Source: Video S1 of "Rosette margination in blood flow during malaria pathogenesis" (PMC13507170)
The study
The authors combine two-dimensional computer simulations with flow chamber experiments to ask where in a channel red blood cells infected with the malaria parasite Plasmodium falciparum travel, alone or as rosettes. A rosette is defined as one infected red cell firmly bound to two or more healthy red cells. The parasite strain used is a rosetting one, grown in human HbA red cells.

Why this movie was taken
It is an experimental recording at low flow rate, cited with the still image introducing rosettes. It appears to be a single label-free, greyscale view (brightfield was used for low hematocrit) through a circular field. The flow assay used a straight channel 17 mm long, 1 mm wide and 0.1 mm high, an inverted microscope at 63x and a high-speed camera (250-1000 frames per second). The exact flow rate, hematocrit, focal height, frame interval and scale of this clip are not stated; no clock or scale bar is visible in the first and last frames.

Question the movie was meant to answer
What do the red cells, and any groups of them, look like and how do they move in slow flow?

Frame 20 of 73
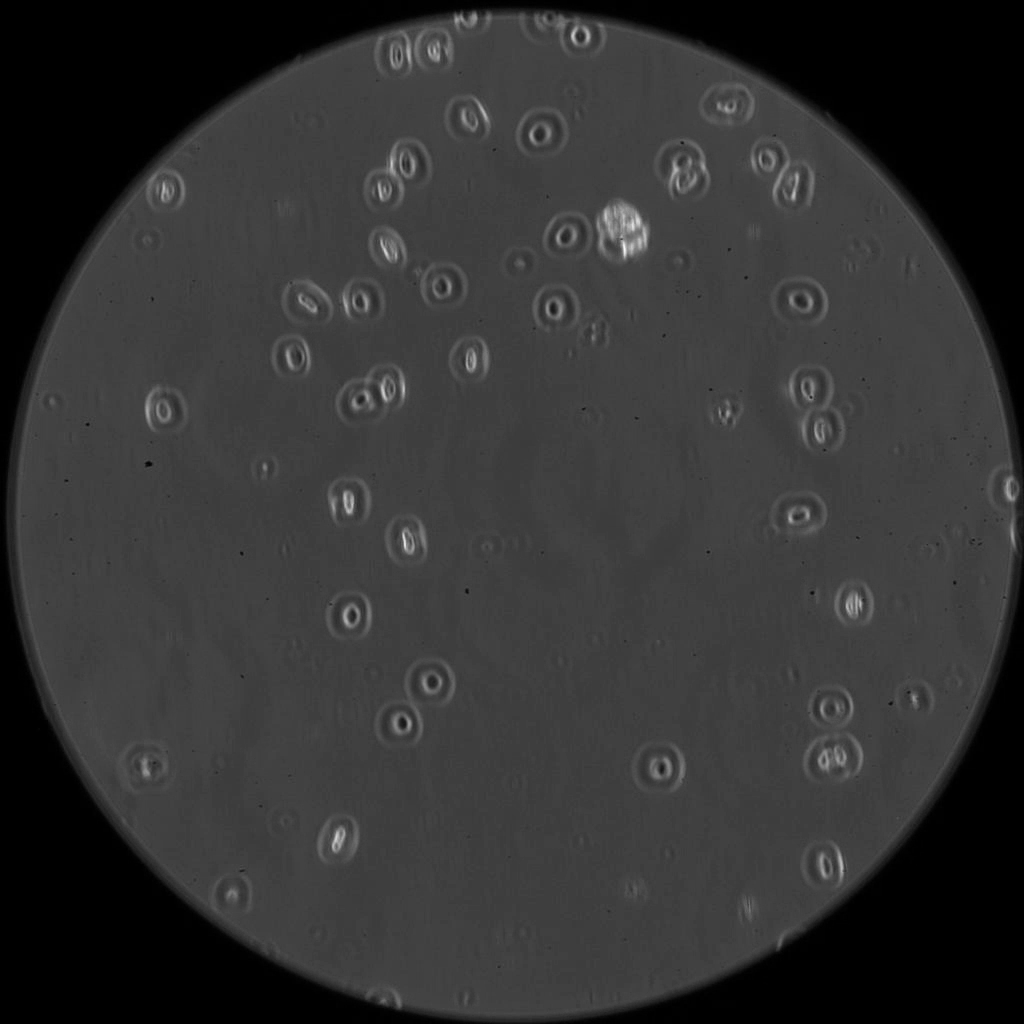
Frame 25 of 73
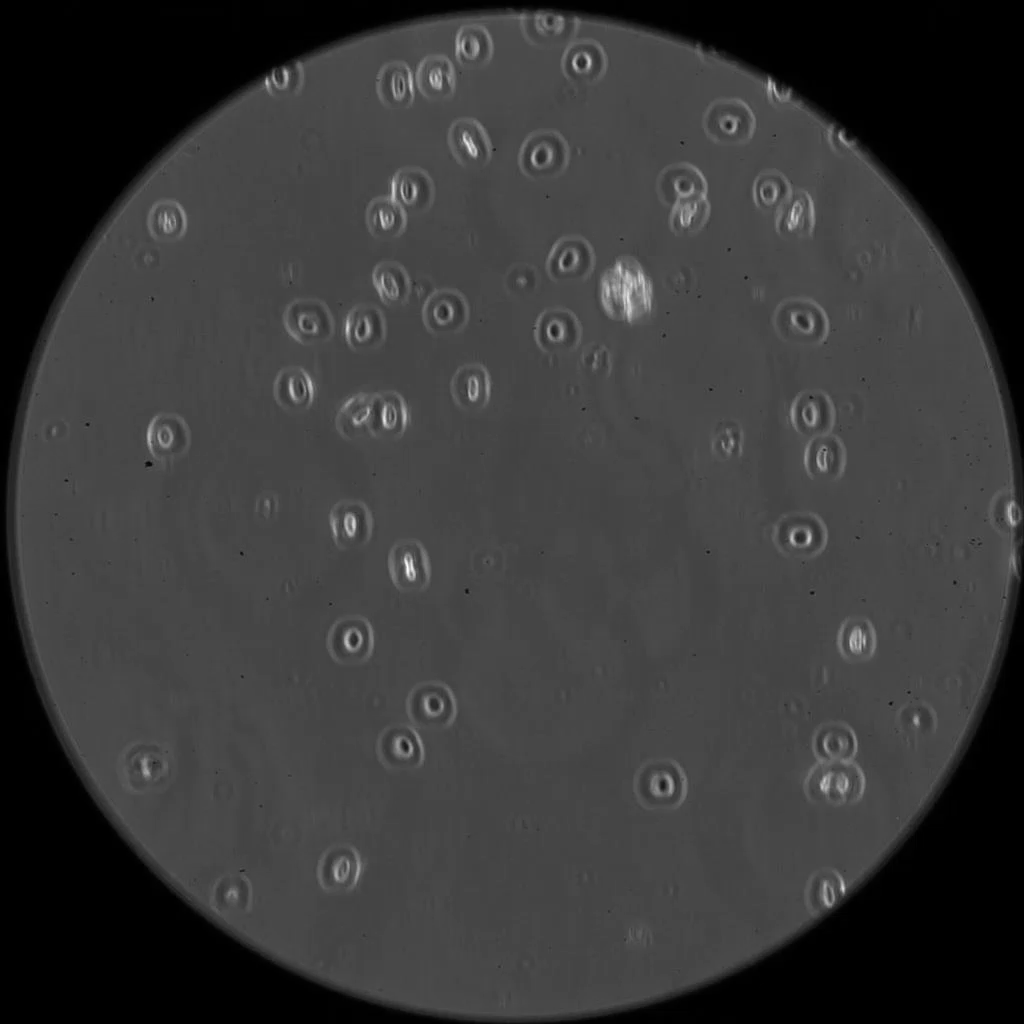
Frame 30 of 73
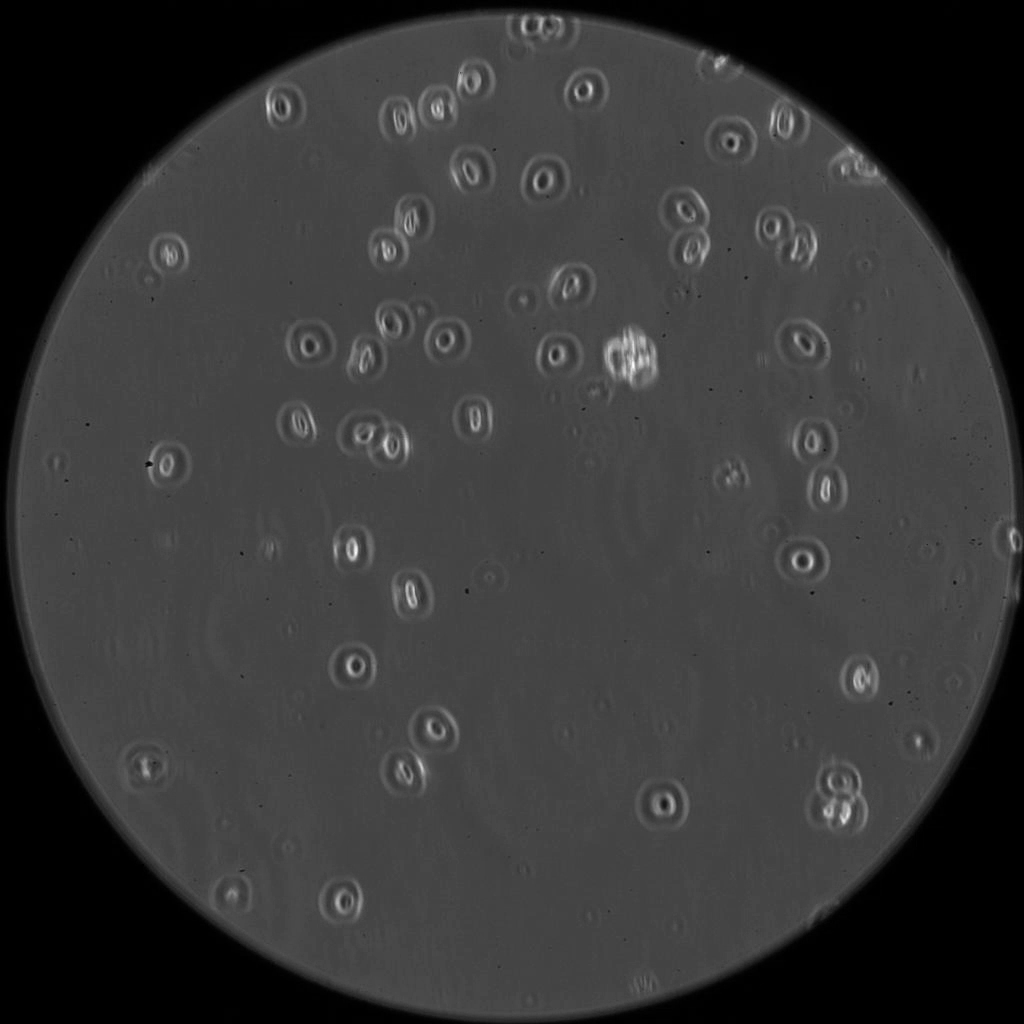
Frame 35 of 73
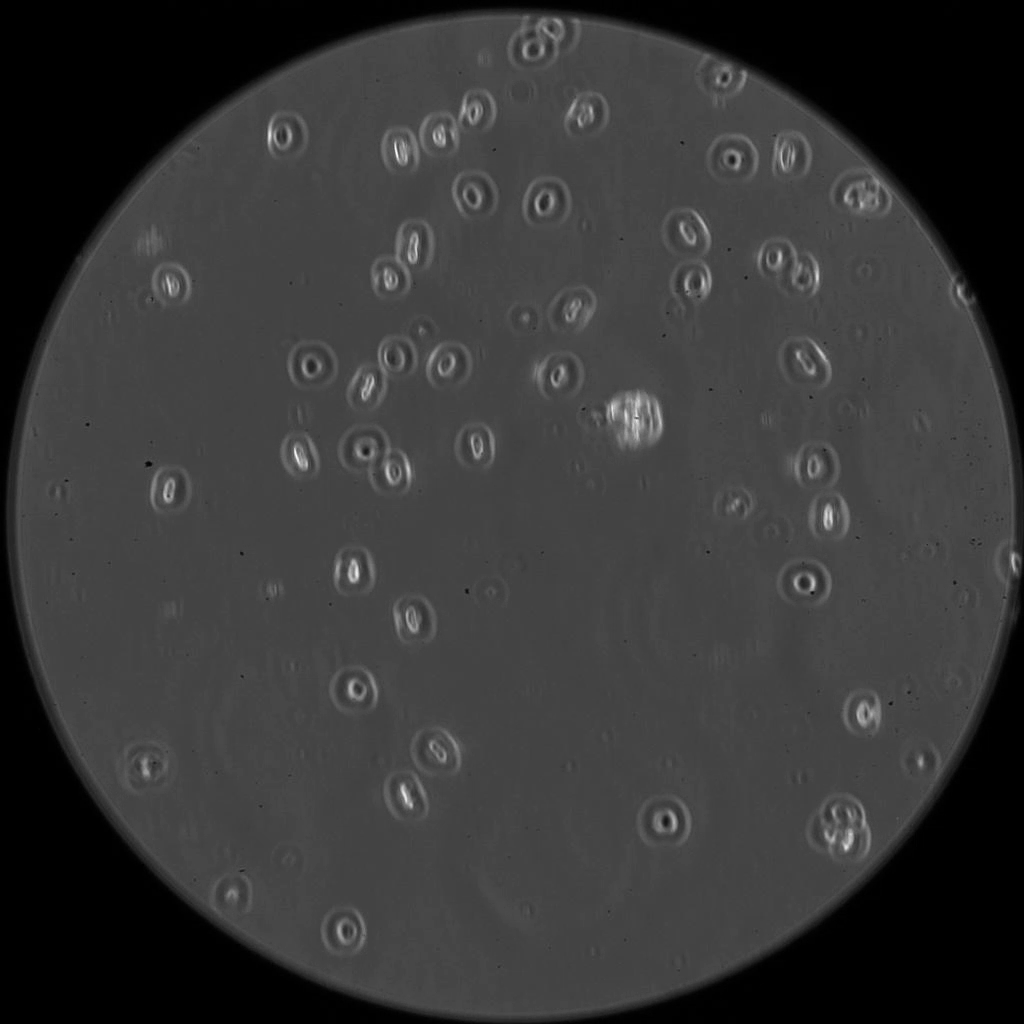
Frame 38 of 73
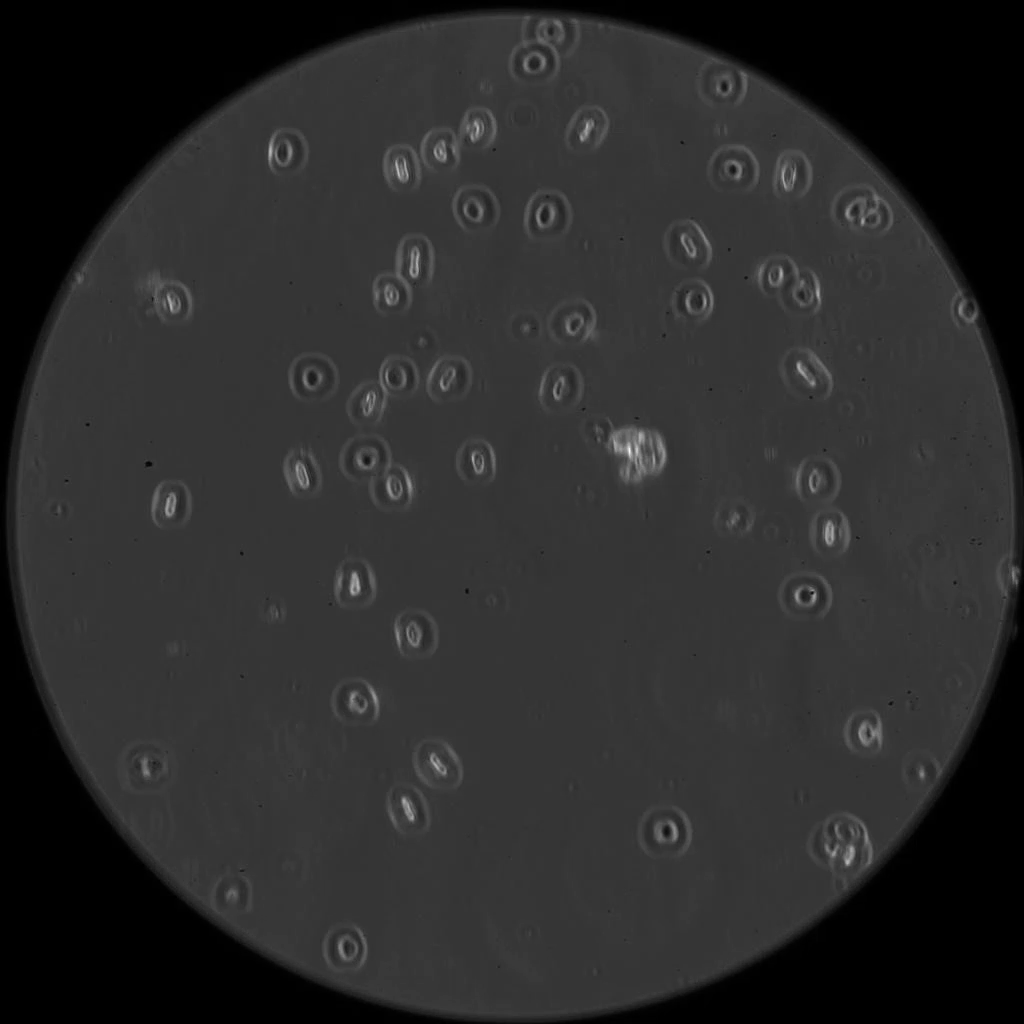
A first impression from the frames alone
Discs tilt to narrow profiles about 10-14 frames after the clump passes level with them. Seen: the first left disc is level with the clump near frame 20 and narrowest near 33. The second is level near frame 30 and narrowest near 40-44. A disc on the far right is level near frame 28 and narrow near 38-40. Each then reopens. The first left slit and the right slit lean in opposite directions, like mirror images about the clump's path. The notes said neighbours were not deflected, which holds for their paths but perhaps not for their orientation. Inference: the flow disturbance around a large rotating aggregate may torque nearby cells without contact. Against it: a disc passed near frames 4-5 at a similar side distance stays face-on for tens of frames, discs elsewhere narrow without the clump, and three cases could be chance.

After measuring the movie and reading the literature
Red cells also flip without the clump passing
Three red cells do turn edge-on 11-14 frames after a clump of cells passes them, but 19 of 46 such turns in the field came before the clump drew level, so ordinary turning in shear flow is the better, though not proven, explanation.

In this slow-flow recording a bright clump of red cells moves down the field at about 11.7 pixels per frame, more than twice the speed of the discs named here. The first reader noticed three discs turning edge-on soon after it passes and asked whether its flow turns them. A direct test needs many passages, or the flow field; neither is available, so the cause stays inferred.

The description is accurate. The two left discs are level with the clump at frames 20 and 30 and edge-on at 34 and 43; the right disc is level at 29 and edge-on at 40. Left and right lean in opposite directions.

The causal reading is not supported. Across 40 discs I found 46 narrow episodes, and 19 came before the clump was level. They are as frequent over 300 pixels from its path as within 100. The best control is a disc at almost the same side distance as the second left one (81 against 76 pixels): it waits 47 frames, then flips with the same lean when the clump is 364 pixels away. Leans elsewhere are not mirrored. The right disc was already leaning at frame 24, before the pass, and is too far for an appreciable disturbance (inference).

Some results go the other way. With passing times shuffled, 3 of 4 discs within 100 pixels have an episode 10-17 frames after the pass, p about 0.01, but that window came from these discs and one hit is an overlap of two cells; without it, 2 of 3, p=0.07. Allowing any lag, 6 of 9 discs within 200 pixels share a lag window, p=0.017, while the same test gives 0.31 within 100 pixels and 0.21 overall. Without the discovery cells and the overlapped one, 1 of 5 hits, as expected by chance. A field-wide burst, 16 of 45 episodes within eight frames, includes discs that the clump has not reached; I cannot explain it. Cell and clump speeds also vary together, so flow or timing is uneven.

In the second experimental movie the wake of one clump has no excess of narrow discs: 4% of 27 against 10% in the matched region, a small sample.

Red cells precessing through these profiles in wall shear are established for single cells (PMC8767062). The source paper mentions only rotation of rosettes; its figure images could not be opened. My verdict is ordinary flipping, about 78%, with an effect on the closest cells not excluded.

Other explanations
1. Flow disturbance of the clump torques neighbours (about 15%). For: the two nearest left discs lag 13-14 frames and both lean '/', the sense expected if the clump drags fluid on their right (inference); the shared-lag result within 200 px (p=0.017 over all lags). Against: track 23, at nearly the side distance of track 24, waits 47 frames and flips with the same lean; no consistent speed change; no excess of narrow discs behind the mmc4 clump. For the right disc, at about 6.6 clump radii, a gradient falling as (a/r)^3 is about 0.3% of local shear (inference), and its turn began before the pass.
2. Flow pulsation or uneven frame timing. Cell and clump speeds vary together, r=0.91, so lags in frames are not clean times. It may help to synchronise flips; the cause of the burst is unknown.
3. Brightness or contrast artefact. Background and cell contrast correlate at -0.46, but after normalisation there are 45 episodes instead of 46, with nearly the same timing. Rejected as the main cause.
4. Direct contact. Lateral centre distance is 58 px or more at the pass and the clump radius about 26 px; peaks come 11-14 frames later. Unlikely.

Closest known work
PMC8767062 (opened, passages read): single red cells near the wall of a flow chamber, viewed along the gradient, flip-flop at low shear (1-20 /s) with precession of the axis, and reach rolling as shear rises. Same: isolated cells change between face-on, edge-on and leaning with no trigger. Different: viscous dextran medium, cells followed singly, no aggregate.
PMC13507170 (opened, source): rotation of the rosette itself.
PMC4208634 (not opened, abstract start only): simulated passing motion of red cells drives leukocyte margination; not flips of bystanders.
Left as new: only the suggestion that a passing aggregate sets the time of neighbours' flips, which is not established here. Searches returned no title or abstract describing it.

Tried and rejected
- Whole-cell second-moment aspect ratio: confounded by the bright halo (narrow discs gave values near 1). Replaced by central brightness plus slit angle of the core. It finds all three reported flips and the late flip of track 23, but it is indirect and also counts brightness swings of cells that are already narrow.
- Circular-shift null (p=0.012 and 0.005): ignores the burst. Replaced by shuffled passing times.
- Virtual clump columns moved by 100 px: within 100 px, 3 of 6 and 3 of 5 hits at lag 10, against 3 of 4 for the real one. The real column has the highest fraction but cells are shared; weak either way.
- A fixed repeat period: only 6 of 9 intervals between repeated episodes lie at 34-59 frames, the others at 14-25, so I do not claim a period.

